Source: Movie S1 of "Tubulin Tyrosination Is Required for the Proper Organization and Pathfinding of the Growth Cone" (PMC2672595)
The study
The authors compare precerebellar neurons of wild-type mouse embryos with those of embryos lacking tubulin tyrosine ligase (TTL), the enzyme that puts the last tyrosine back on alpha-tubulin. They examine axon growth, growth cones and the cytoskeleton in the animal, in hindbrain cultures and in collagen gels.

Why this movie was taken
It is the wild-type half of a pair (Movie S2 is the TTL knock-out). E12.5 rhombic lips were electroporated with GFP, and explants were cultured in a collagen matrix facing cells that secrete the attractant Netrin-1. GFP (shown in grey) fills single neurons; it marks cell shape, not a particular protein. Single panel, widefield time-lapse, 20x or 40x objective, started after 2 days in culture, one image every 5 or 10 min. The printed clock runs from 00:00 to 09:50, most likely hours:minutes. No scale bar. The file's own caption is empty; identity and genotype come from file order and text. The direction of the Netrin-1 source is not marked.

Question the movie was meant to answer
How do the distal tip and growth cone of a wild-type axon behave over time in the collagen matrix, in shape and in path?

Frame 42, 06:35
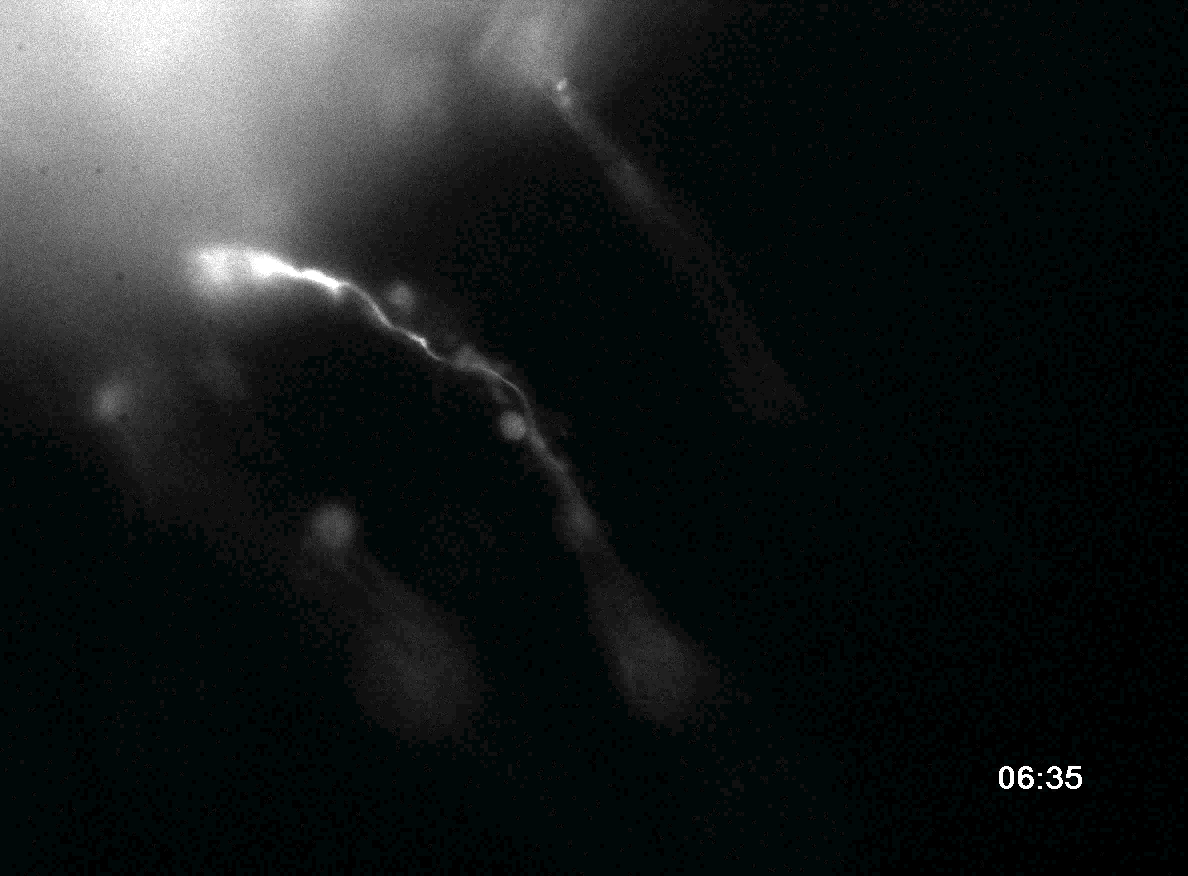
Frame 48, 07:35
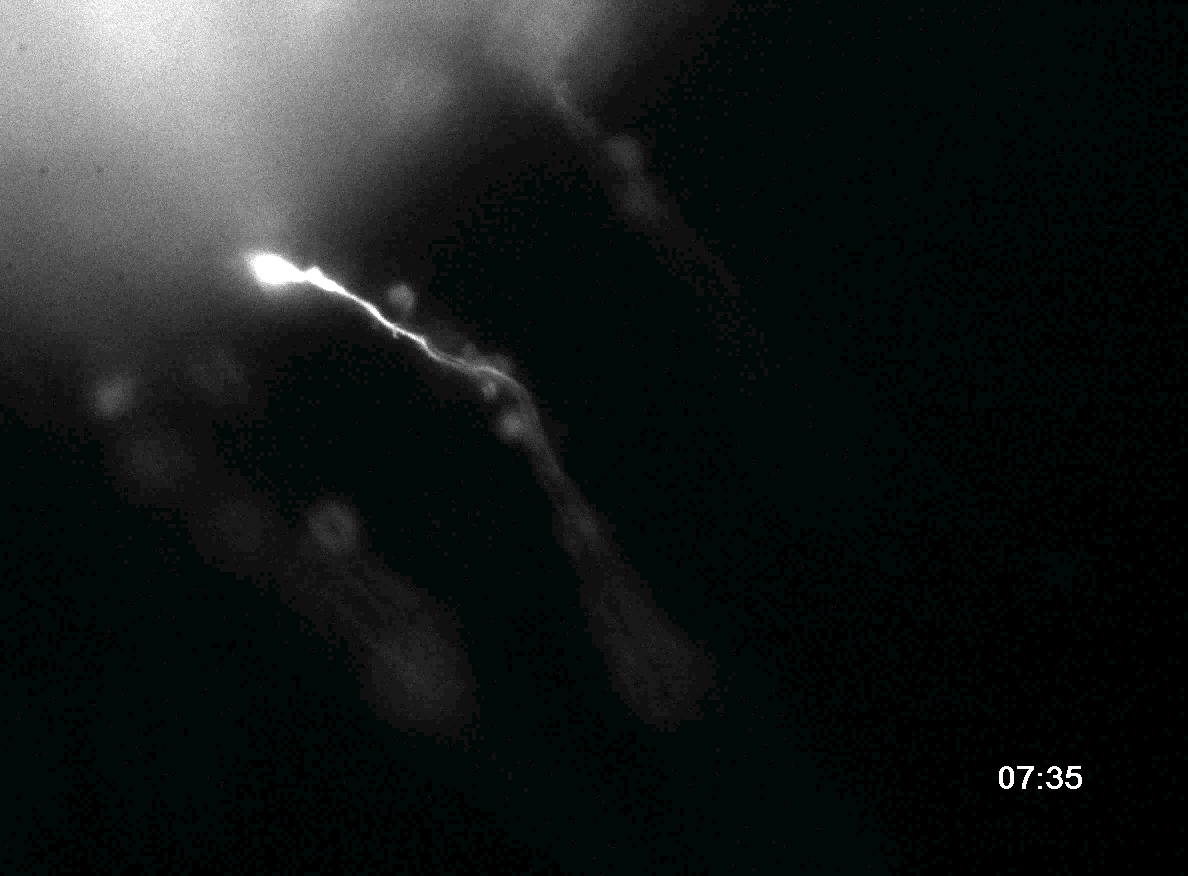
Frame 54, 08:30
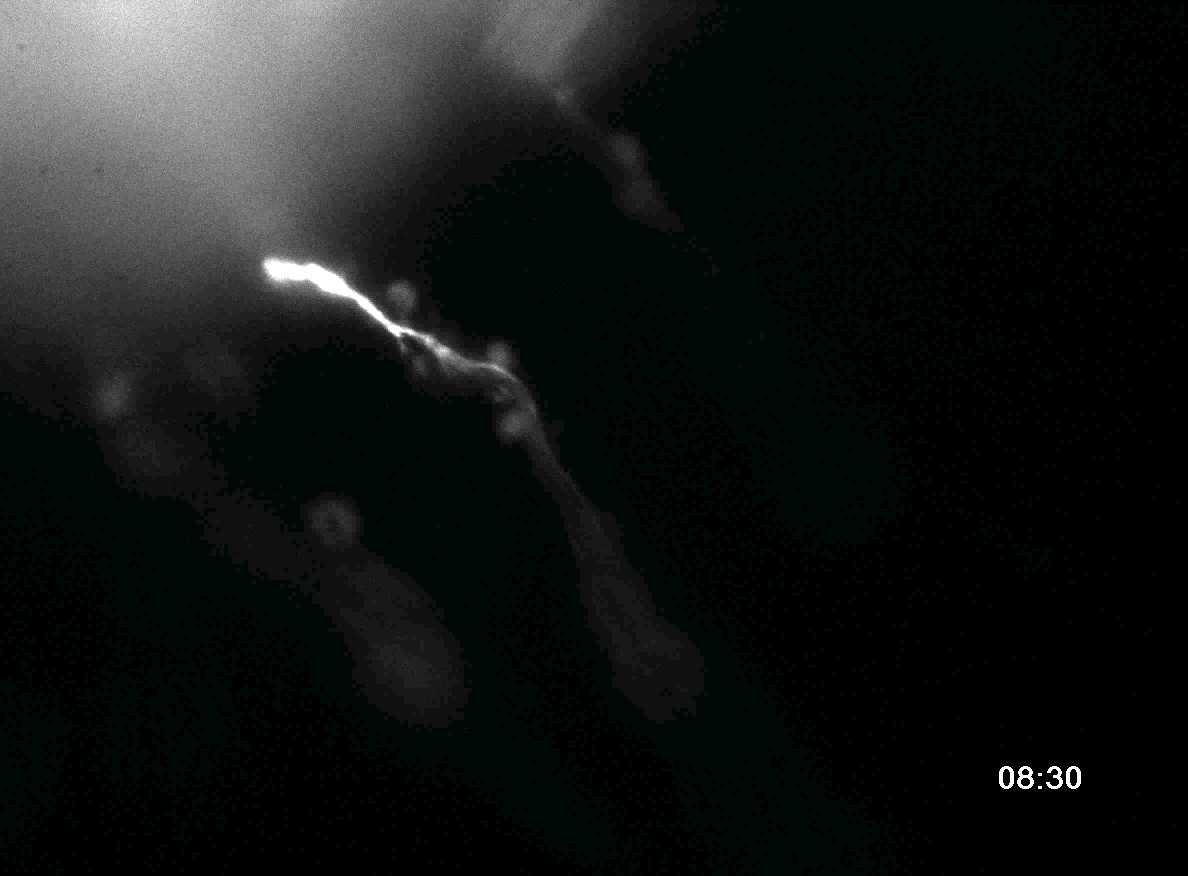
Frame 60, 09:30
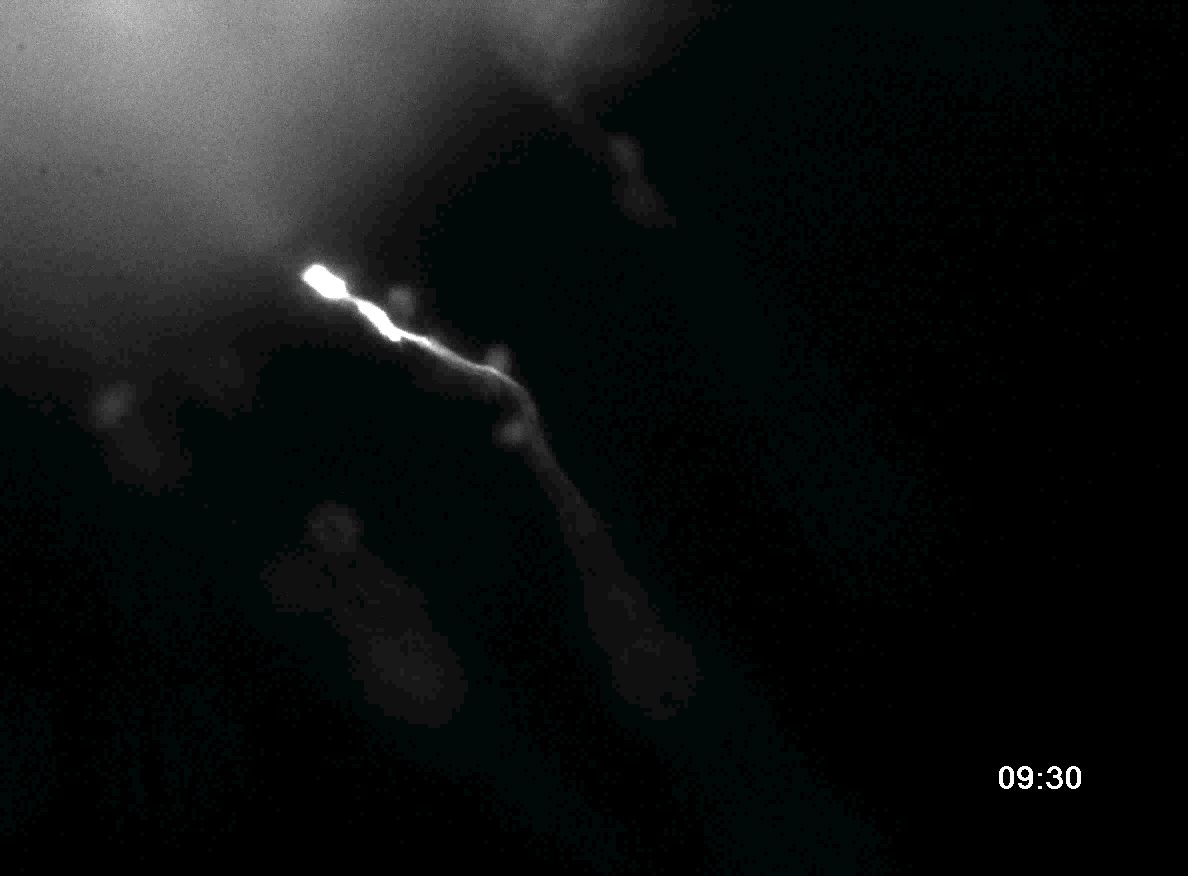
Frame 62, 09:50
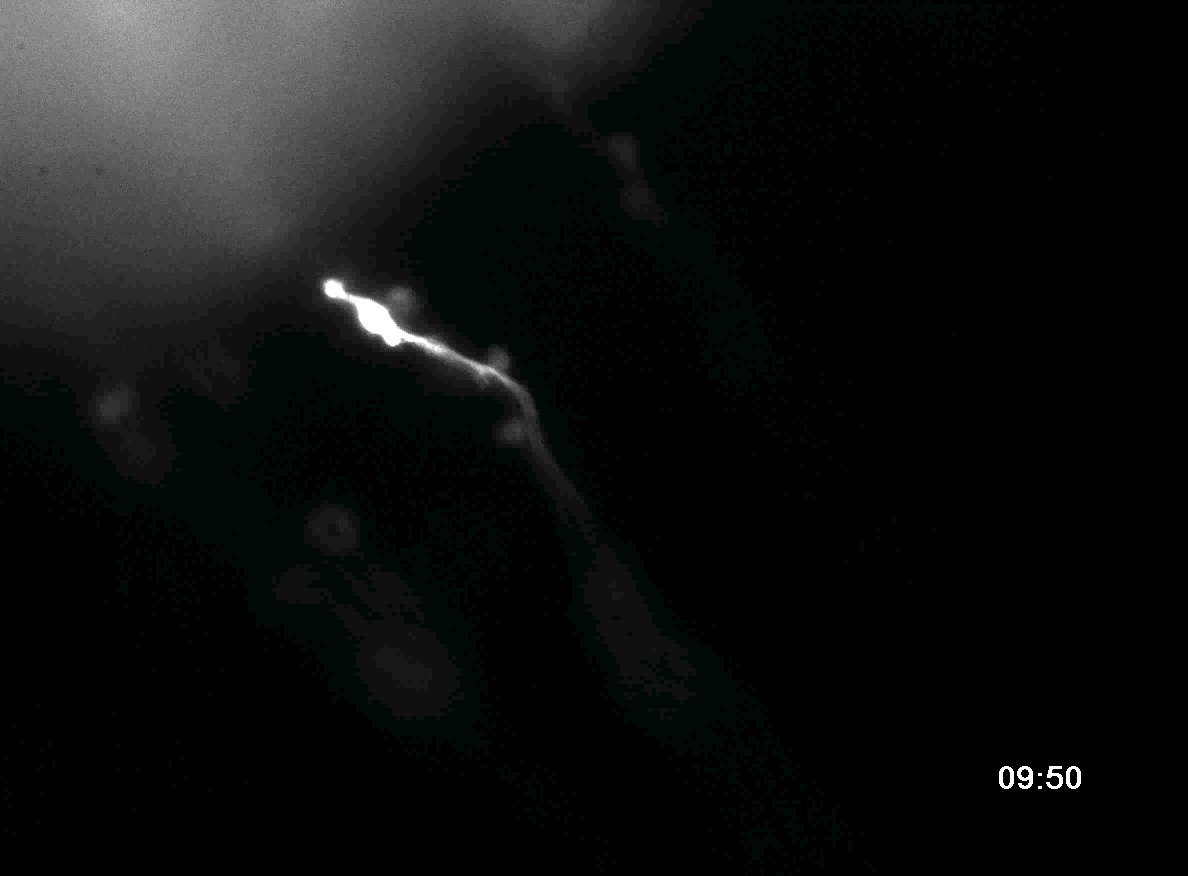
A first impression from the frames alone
Repeated two-stroke soma translocation with similar steps after hours of near standstill. Frames show the same order three times. GFP-filled cytoplasm swells ahead of the soma, a neck appears between the two, then the rear body empties or draws in (complete by about 07:35, again by about 08:50-09:00, nearly complete at 09:50). By eye the steps are similar in length and roughly an hour apart, whereas the presumed soma barely moved between about 03:00 and 05:00. Dilation-first saltatory movement is known in other migrating neurons. The late onset of a fairly regular cadence, while the visible distal ending gains nothing, is not explained by the background. Inference: leaving the dense explant for collagen may switch the cell into cyclic movement, or a local oscillator of dilation and contraction may run independently of tip advance. Emergence into focus may simply reveal a rhythm that was hidden earlier.

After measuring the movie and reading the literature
Neuron leaves tissue in jumps, not clockwork
In this movie one mouse hindbrain neuron three times swells ahead of its cell body and then pours the body into the swelling, which is the familiar jerky way neurons travel, and it had not just begun to move, since the body had already covered at least as much ground in the first hours.

A late switch into a regular cycle, the surprising part of this finding, is not supported. Periodicity cannot be tested on two intervals, and the nucleus is unlabelled, so cause and mechanism are untested.

What is seen is one neuron pulling its body out of the explant along a process already laid in collagen. Cytoplasm collects ahead of the body, a neck appears, and the rear then empties forward. This happens in three of three in-focus transfers, at about 07:20, 08:37 and 09:45, the last incomplete when the film ends. Each time the front compartment had filled beforehand. The main body jumps 46, 39 and 57 pixels; a separate kymograph gives 41, 38 and 51. Against a clean two-stroke, about half the emptying is gradual before each drop, and area lost and gained do not match, as saturation would cause.

The body did not start moving late. Out of focus, it travels about 190 pixels in the first two and a half hours, 75 of them in 20 minutes. Like for like, that is about 75 pixels per hour against 64 later: at least comparable. From 03:00 to 05:00 it slows while blurred; standstill is not shown. It sharpens around 05:35, which makes stepping seem to begin. No earlier swelling cycle can be seen, so a change of mode at the edge is unlikely rather than excluded. The intervals are 77 and 68 minutes; an unclear earlier event would add 105.

In one knock-out neuron inside its explant (file S2) the body jumps three times, irregularly, with a clear swelling ahead before only one. The other two movies show only axon tips.

I infer ordinary two-stroke nucleokinesis. The nearest opened paper measures swelling followed by soma entry in cortical interneurons. Another suggests that the dilation's distance may set step length, and reports no rhythm. What is left as new is the cell type and a slower pace. Necks about 60 pixels apart, one present before the body arrives, leave fixed narrow places possible, though that neck drifts and saturation weakens it.

The paper partly shows this: Fig. 6A uses this very file, named Movie S3, and Fig. 6A' draws the body leaving in six stages. The file labelled S3 matches Fig. 5C. The passages read describe no steps or swellings. A nuclear label with z-stacks at 1-2 minute intervals, in many neurons, would settle it.

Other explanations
1. Switch into cyclic movement on entering collagen (8%). For: in 1 of 1 wild-type soma, clear two-body cycles are seen only at or beyond the edge; the TTL-null cell inside its explant shows a leading swelling before only 1 of 3 jumps. Against: comparable advance earlier inside the tissue; jumping inside the explant in the TTL-null cell. Blur would hide earlier cycles.
2. Local oscillator with a fixed period (4%). For: about 77 and 68 min. Against: n = 2 intervals; 105 min if the unclear event counts, CV 0.23; cortical steps reported to lack rhythm.
3. Step length set by fixed narrow places in matrix or process (12%, can coexist with the main explanation). For: necks near 113, 175, 233 px, and a minimum at 158-178 before the body arrives. Against: that minimum drifts about 20 px, the 233 neck is first clear at about f47-49, a neck between two lobes is found by definition, and saturation shapes it.
4. Two different cells, front and rear (3%). Against: 3 of 3 transfers show loss behind with gain ahead and a continuous process. Area imbalance and missing nuclear label leave it formally open.
5. Focus, gain or saturation artefact (2% for the transfers; about 60% for the sudden-onset look at f36). Background and sharpness drift, but neighbours stay put.

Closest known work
Nearest opened: PMC7642122 (passages), cortical interneurons; each cycle starts with a swelling and ends with soma translocation into it; 2.5 events/h, pause 31 min. Same sequence; differs in cell type, roughly threefold more frequent, many cells measured. Left as new: only the cell type (one precerebellar neuron entering collagen) and the slower pace.
PMC2440755 (passages): cortical neurons on fibres; step distance may be set by the nucleus-to-dilation distance; about 8 steps/h, said to lack rhythm.
Not opened, abstracts only: PMC5331215, 'two-stroke' nucleokinesis in cerebellar granule neurons; PMC4289176, saltatory cadence of granule neurons; PMC7490296 and PMC11790904, saltatory extension and soma translocation as a general rule.
PMC5434118 (pontine neuron review): word search for saltatory, nucleokinesis, live imaging, no match.

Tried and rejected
Whole-movie body tracking jumped onto the front swelling from f34; compartment areas and the kymograph were used instead. Tracking of the blob near (400,295) slipped onto the process from f45 and was discarded; the other two references stayed within several px. Half-maximum width was dominated by explant glow. No periodicity test: two intervals only. The first S2 script failed on image shape, rerun in a check. An earlier draft called early movement clearly faster than late; comparing like with like (body peak) gives about 75 against 64 px/h, so this was narrowed to 'at least comparable'. Searches for stepwise precerebellar soma movement found none in the titles and abstracts returned.

